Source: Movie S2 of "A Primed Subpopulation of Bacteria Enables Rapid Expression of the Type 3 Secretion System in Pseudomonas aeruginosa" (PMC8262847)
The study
The authors use fluorescent reporters and single-cell lineage tracking to study how genetically identical Pseudomonas aeruginosa cells express the type 3 secretion system (T3SS), a virulence machine, and its master regulator ExsA.

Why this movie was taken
To follow both reporters in live cells without T3SS-activating signal. Wild-type strain PA14 carries two chromosomal reporters: mTagRFP-t placed directly after the exsA gene (RFP, reports ExsA expression) and PexoT-sfGFP (GFP, reports transcription of a T3SS effector gene). Cells grow into a microcolony on an agarose pad of MinS + 5 mM CaCl2 (nonactivating) at 37°C. Two labelled panels show the same field: RFP left, GFP right, in greyscale. Frames are 15 min apart; the total is given as 6 h in the text and 8 h in a caption. No clock or scale bar is visible. Unsure: the captions of Movies S2 and S3 appear swapped; the caption attached to this file describes activating medium and three channels, but the main text and the two panel labels fit the nonactivating movie.

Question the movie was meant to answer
How do the RFP and GFP signals of individual cells behave over time as a microcolony grows without activating signal?

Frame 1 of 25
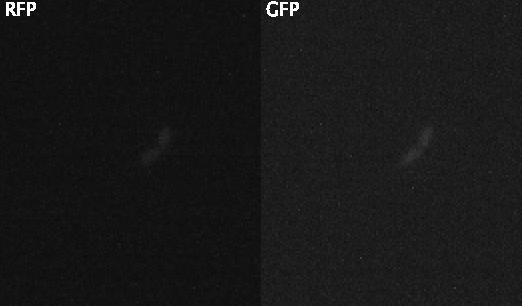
The colony's founder is a late-dividing *P. aeruginosa* cell, or two sisters still joined end to end: a short, bent rod whose RFP signal dips at the middle, probably at the septum. Both reporters are barely above background, so the T3SS genes are off or close to basal.

The T3SS is a needle that injects toxins such as ExoT into host cells. From other work, ExsA activates the T3SS promoters, including the one upstream of its own operon, which makes a positive feedback loop. With calcium plentiful, the secretion channel stays shut and ExsE remains inside the cell. ExsE occupies ExsC, leaving ExsD free to bind and block ExsA. Calcium depletion or host contact lets ExsE leave, which releases ExsA.

The mTagRFP-t placed after exsA reports expression of the regulator, and PexoT-sfGFP reports what active ExsA does at a target promoter. Here 5 mM calcium should keep the brake on, so the movie asks whether any descendants still switch on, and whether rises in RFP and GFP go together and pass down lineages. Both proteins are probably stable, diluted mainly by growth, so brightness reflects past as well as present expression. The present faint glow could be leaky transcription, inherited protein or autofluorescence; this frame cannot separate them.

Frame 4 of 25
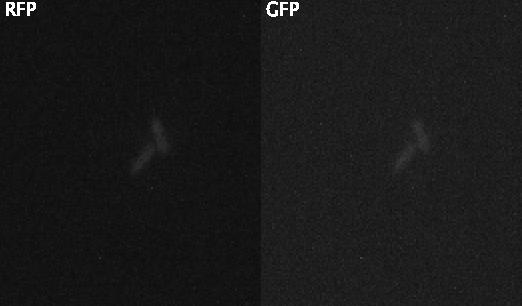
The two sister cells come apart and grow as independent rods, and both raise their exsA reporter while the T3SS target promoter stays quiet. The upper sister first pivots at the shared junction, then its inner pole slips past the lower sister's by the third time point, turning the end-to-end pair into a bent "V". Continued elongation against agarose probably drives this: once the septal wall splits, the two new poles can no longer bear the push and slide sideways. This supports the earlier reading of the central dip as a septum.

Combined cell length rises roughly one and a half times in 45 min, which should dilute a fixed protein pool by about a third. GFP holds steady, but RFP per cell climbs by about half and total RFP more than doubles. The sisters must therefore be gaining mature mTagRFP-t faster than they dilute it; steady GFP argues against a focus change. Because mTagRFP-t takes about 87 min to mature [PMC13251382], some or all of this gain may come from protein made before filming, so it reports modest exsA expression but not when it was transcribed. The sisters match each other in both signals.

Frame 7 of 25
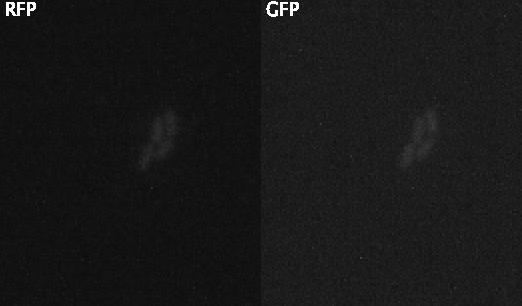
The two sisters fold alongside each other and then appear to divide again, so the colony reaches about four cells while its modest exsA signal peaks and starts to ease. By the first new time point the arms of the "V" have closed and the rods lie largely side by side. Over the next 30 min each rod dips in signal or breaks in outline near its middle, and the pair becomes a compact, staggered cluster. Faint, touching cells make the exact septation time uncertain. Lateral contact probably keeps the cells together, while elongation confined by the agarose slides them past each other.

RFP per cell stops climbing at the first new time point and then slips by about a tenth, while GFP stays flat. Total RFP still rises, so mTagRFP-t continues to be made or to mature, but now slightly more slowly than growth dilutes it. The founders' RFP gain was thus a modest, passing rise rather than the start of full T3SS induction. The steady GFP looks more like a constant background, from autofluorescence or basal transcription, than an inherited pool, which would have thinned. The two sisters' descendants still match in RFP.

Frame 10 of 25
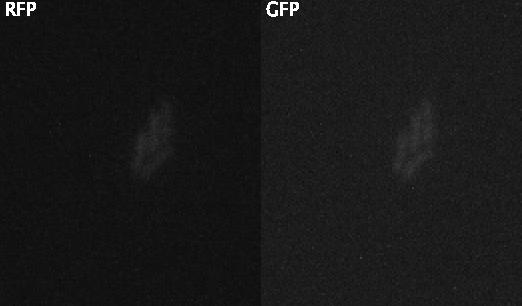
The microcolony keeps growing as a tight raft of aligned rods, and its two founder lineages begin to part in exsA reporter while GFP stays even. Over 45 min the raft lengthens and widens steadily, covering roughly one and a half times its earlier area. The lower cell that jutted out at one end becomes flanked by neighbours, filling the notch in the outline. Elongating rods probably slide along each other and bulge sideways where agarose and lateral contact resist lengthening.

The file of rods that appears to descend from the upper founder sister loses about a quarter of its RFP, whereas the opposite file, from the lower sister, barely changes. GFP does not differ between the files, so neither focus nor cell loss explains the gap. Dilution with little new mTagRFP-t would produce such fading, so one lineage has probably stopped replacing its reporter while the other goes on making it. The absence of any bright GFP cell fits calcium holding ExsA in check, though so few cells could easily miss a rare switch.

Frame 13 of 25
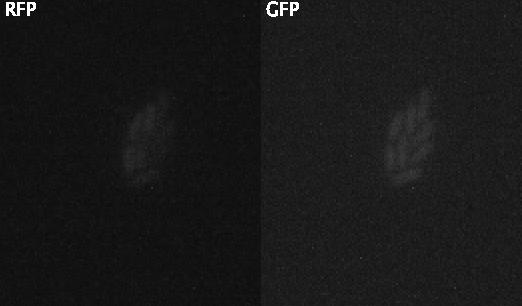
The colony keeps growing with its T3SS target promoter uninduced, while the split in exsA reporter between its two sides widens. Rods along one long side, at the upper tip and at the lowest end fade further, to little more than half the RFP of the opposite side, whose rods change little. GFP stays dim and nearly even across the raft, which makes cell loss or a focus tilt unlikely.

The fading side loses RFP about as fast as growth alone would thin a fixed pool, so its cells have probably nearly stopped making mTagRFP-t. The other side must still be adding reporter to hold its level through the same growth, so its RFP is not just autofluorescence. The faint cells appear to descend from one founder sister and the retaining cells from the other, so ancestry is a likely basis for the split, although individual rods are hard to follow. Higher RFP without higher GFP would fit exsA expression while ExsD still restrains ExsA activity.

Meanwhile the raft widens, and its lowest rods swing across the end of the pack, probably pushed aside by elongating neighbours.

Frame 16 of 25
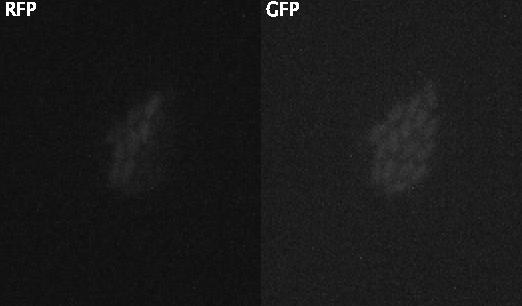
The rod with the strongest exsA signal, near the upper tip, elongates and divides into two end-to-end daughters, while the T3SS target promoter stays quiet. It is a single long rod through the second new time point; by the third a clear gap separates two shorter rods of nearly equal RFP. These sisters form the upper part of an oblique string of RFP-retaining cells that runs down to the lower flank.

The opposite flank, the lowest rods and the tip cell itself sink almost into background, although GFP shows all of them still present. Their loss is what growth would cause with little mTagRFP-t replacement. The string holds its brightness, and the dividing rod gains slightly, while the colony's area grows about one and a half times, so these cells are still making or maturing reporter.

The daughters therefore start with the same slightly raised exsA state, inherited from one mother. GFP does not mirror the split between RFP-retaining and RFP-lost cells, which fits ExsD still restraining ExsA, or a GFP glow that is mostly autofluorescence.

Meanwhile rods bulge out at one shoulder, and the gap above the crosswise lowest rods closes.

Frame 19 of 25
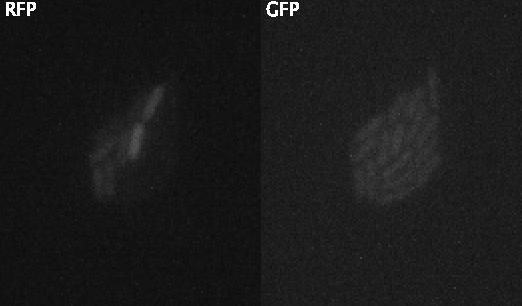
The two sister rods lying end to end near the upper tip switch exsA expression up, and the first clearly exsA-high cells emerge without activating signal. Their RFP climbs at each time point, most strongly in the lower sister, roughly doubling there while both rods elongate. Synthesis and maturation must therefore outpace dilution, which inheritance alone cannot explain. mTagRFP-t takes about 87 min to mature [PMC13251382], so the transcription behind this rise probably began in their mother, before she divided. The sisters then diverge, although they started nearly equal.

Cells on the lower flank also gain RFP, by roughly a quarter, so they too are expressing exsA, only more weakly. The opposite side stays near background.

GFP shows only a faint excess in the brighter rod. In related work, a weak cAMP-dependent promoter just upstream of exsA can fire without ExsA and create such ExsA-positive, effector-negative "primed" cells in high calcium [PMC13251382]. Firing of that promoter with ExsD still blocking ExsA would fit here, though the reporter does not show which promoter acts.

The raft meanwhile widens, and an RFP-dim tip cell is pushed outward.

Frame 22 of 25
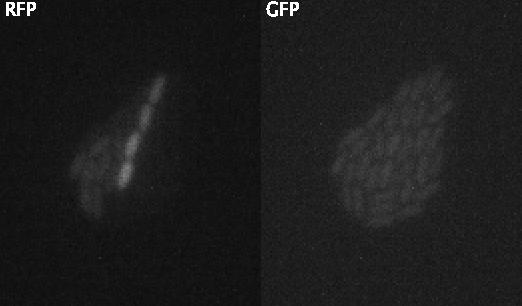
The exsA-high state passes through another division: the two RFP-bright rods elongate, constrict near their middles, and by the second new time point read as four shorter rods still end to end. RFP stays high in all four and keeps rising, especially in the lower pair. Division alone splits stable mTagRFP-t without changing its concentration, so the rise during growth means the daughters are still making or maturing reporter. Sisters resemble each other more than their cousins: the lower pair, from the brighter mother, remains brighter. This is direct evidence of lineage inheritance.

Rods touching the chain on one side stay at background and those on the other carry far less RFP, arguing against a signal spreading between neighbours and for a cell-intrinsic switch. The lower-flank cells do not dilute away: their weaker RFP rises by about a fifth as they multiply, so they too keep expressing exsA.

GFP in the lower bright daughters is about a third above that of typical rods, the strongest in the colony but still dim. This could be a small leak of exoT transcription or RFP light crossing into the GFP channel; either way, ExsD probably still holds most ExsA inactive. The raft keeps expanding, with neighbours now flanking the formerly protruding tip cell.

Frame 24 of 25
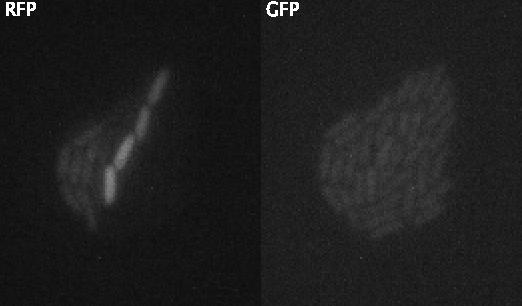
The exsA-high family now holds its raised state by producing reporter about as fast as it grows. Its four rods lengthen by roughly a quarter in 30 min without another clear division; RFP stays level in the upper pair and gains a further tenth or so in the lower pair. Growth should have diluted a fixed pool of mTagRFP-t by about a fifth, and the family's total RFP instead rises by about a third. The steep rise in concentration has eased, but making or maturing of reporter has not stopped. The lower pair remains brighter than its cousins, so the lineage difference persists.

GFP keeps its small excess in the lowest bright rods without becoming a bright signal, so the high-exsA state has not led to clear exoT transcription, as expected if ExsD still restrains ExsA.

The chain buckles as the lowest rod swings at its pole-to-pole junction, probably pushed by growing neighbours. The weaker RFP cells along the flank align into a curved sheaf and brighten by a further tenth or so despite growth, while the opposite side stays dark, so the sheaf is actively expressing exsA rather than carrying a residue.

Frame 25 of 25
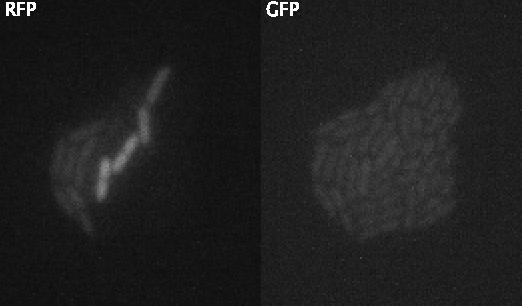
The exsA-high family ends the movie still making up for its growth: RFP in its four rods stays about level as they lengthen by roughly a tenth, so the family's total RFP goes on rising. A level signal in growing cells means that production or maturation of mTagRFP-t matches dilution; had both ceased, the rods would be fading. Since the protein matures slowly, part of this supply may come from transcription that has already ended, so one interval cannot show whether exsA is still being transcribed. The lower pair still outshines its cousins, so the inherited difference lasts to the end. The sheaf on the flank also holds or slightly gains RFP.

The chain buckles into a zigzag as the lowest rod's upper pole and the third rod's lower pole slip past their neighbours. Growth in the crowded raft probably drives this, as it did when the founder pair folded.

GFP stays low, with the lower bright rods still about a third above typical rods, too little to count as exoT induction and possibly RFP spillover. In this colony, exsA expression varies and passes down a lineage, while target transcription stays near basal. That fits ExsD holding ExsA inactive, although the movie does not show ExsD directly, and one bright family cannot give a switching frequency.

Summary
In *P. aeruginosa*, ExsA activates the T3SS genes. From other work, high calcium keeps the secretion channel shut, leaving ExsD free to block ExsA. A founder pair of cells, both reporters dim, grows over 6 h into a crowded raft of several dozen rods. The pair separates by 45 min, gains RFP by about half in the first hour while GFP stays flat, folds side by side and reaches about four cells by 1.5 h.

RFP becomes uneven by 2 h 15 min: the side that appears to descend from one founder sister fades about as fast as growth dilutes, while the other side keeps making mTagRFP-t. Between 3 h 30 min and 3 h 45 min the strongest rod divides, and by 4 h 30 min its two daughters have clearly raised their RFP. By 5 h 15 min they have divided into four RFP-bright rods. Their brightness then nearly levels off to 6 h while they grow, so production or maturation of reporter keeps pace with dilution. Weaker flank cells also gain RFP. PexoT-sfGFP stays dim throughout, so exoT transcription remains near basal, which fits restrained ExsA.

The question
Without activating signal, RFP diverges between cells whereas GFP stays low. More than half of the raft ends near RFP background, one flank rises slowly to intermediate RFP (about twofold, frames 13–25), and one family becomes clearly bright (frames 16–22). That family passes its raised state through a division, with the brighter mother's daughters remaining brighter (frames 19–25). Its lower rods hold a GFP excess of about a third over typical rods (frames 21–25), which may be spillover from RFP or a slight leak. In the companion activating-medium movie, colonies with similar RFP show GFP two to three times stronger, so this is not T3SS induction.

The movie answers clearly for this colony, but only partly in general. One colony gives no switching frequency, the GFP glow matches that of a T3SS-OFF colony and may be largely autofluorescence, and dim cells prevent full lineage tracing.

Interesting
1. The fate split may go back to the founder pair: one sister's descendants seem to stop making mTagRFP-t after about 1 h and dilute to background, while the other's give both the bright family and the flank sheaf. Sure of the fading, moderately sure of the ancestry. Test by tracking lineages in phase contrast across many colonies, with a reporter-free strain as baseline.

2. Two exsA-positive levels coexist, and both rise: a steep family and a slow sheaf. They could be early and late stages of one switch, or two rates of expression. The pattern is clear, its cause is not. Test with longer imaging, and by disrupting the cAMP-dependent *exsA* promoter or ExsA autoregulation separately.

3. The trigger probably came in the bright sisters' mother. Her division is seen just before the steep rise, and mTagRFP-t needs about 87 min to mature [PMC13251382]; a shared local environment is less likely because adjacent rods do not follow. The same delay makes it unclear whether transcription is still on at the end. Test with a fast-maturing or destabilised reporter, comparing onset times in sisters, cousins and neighbours.

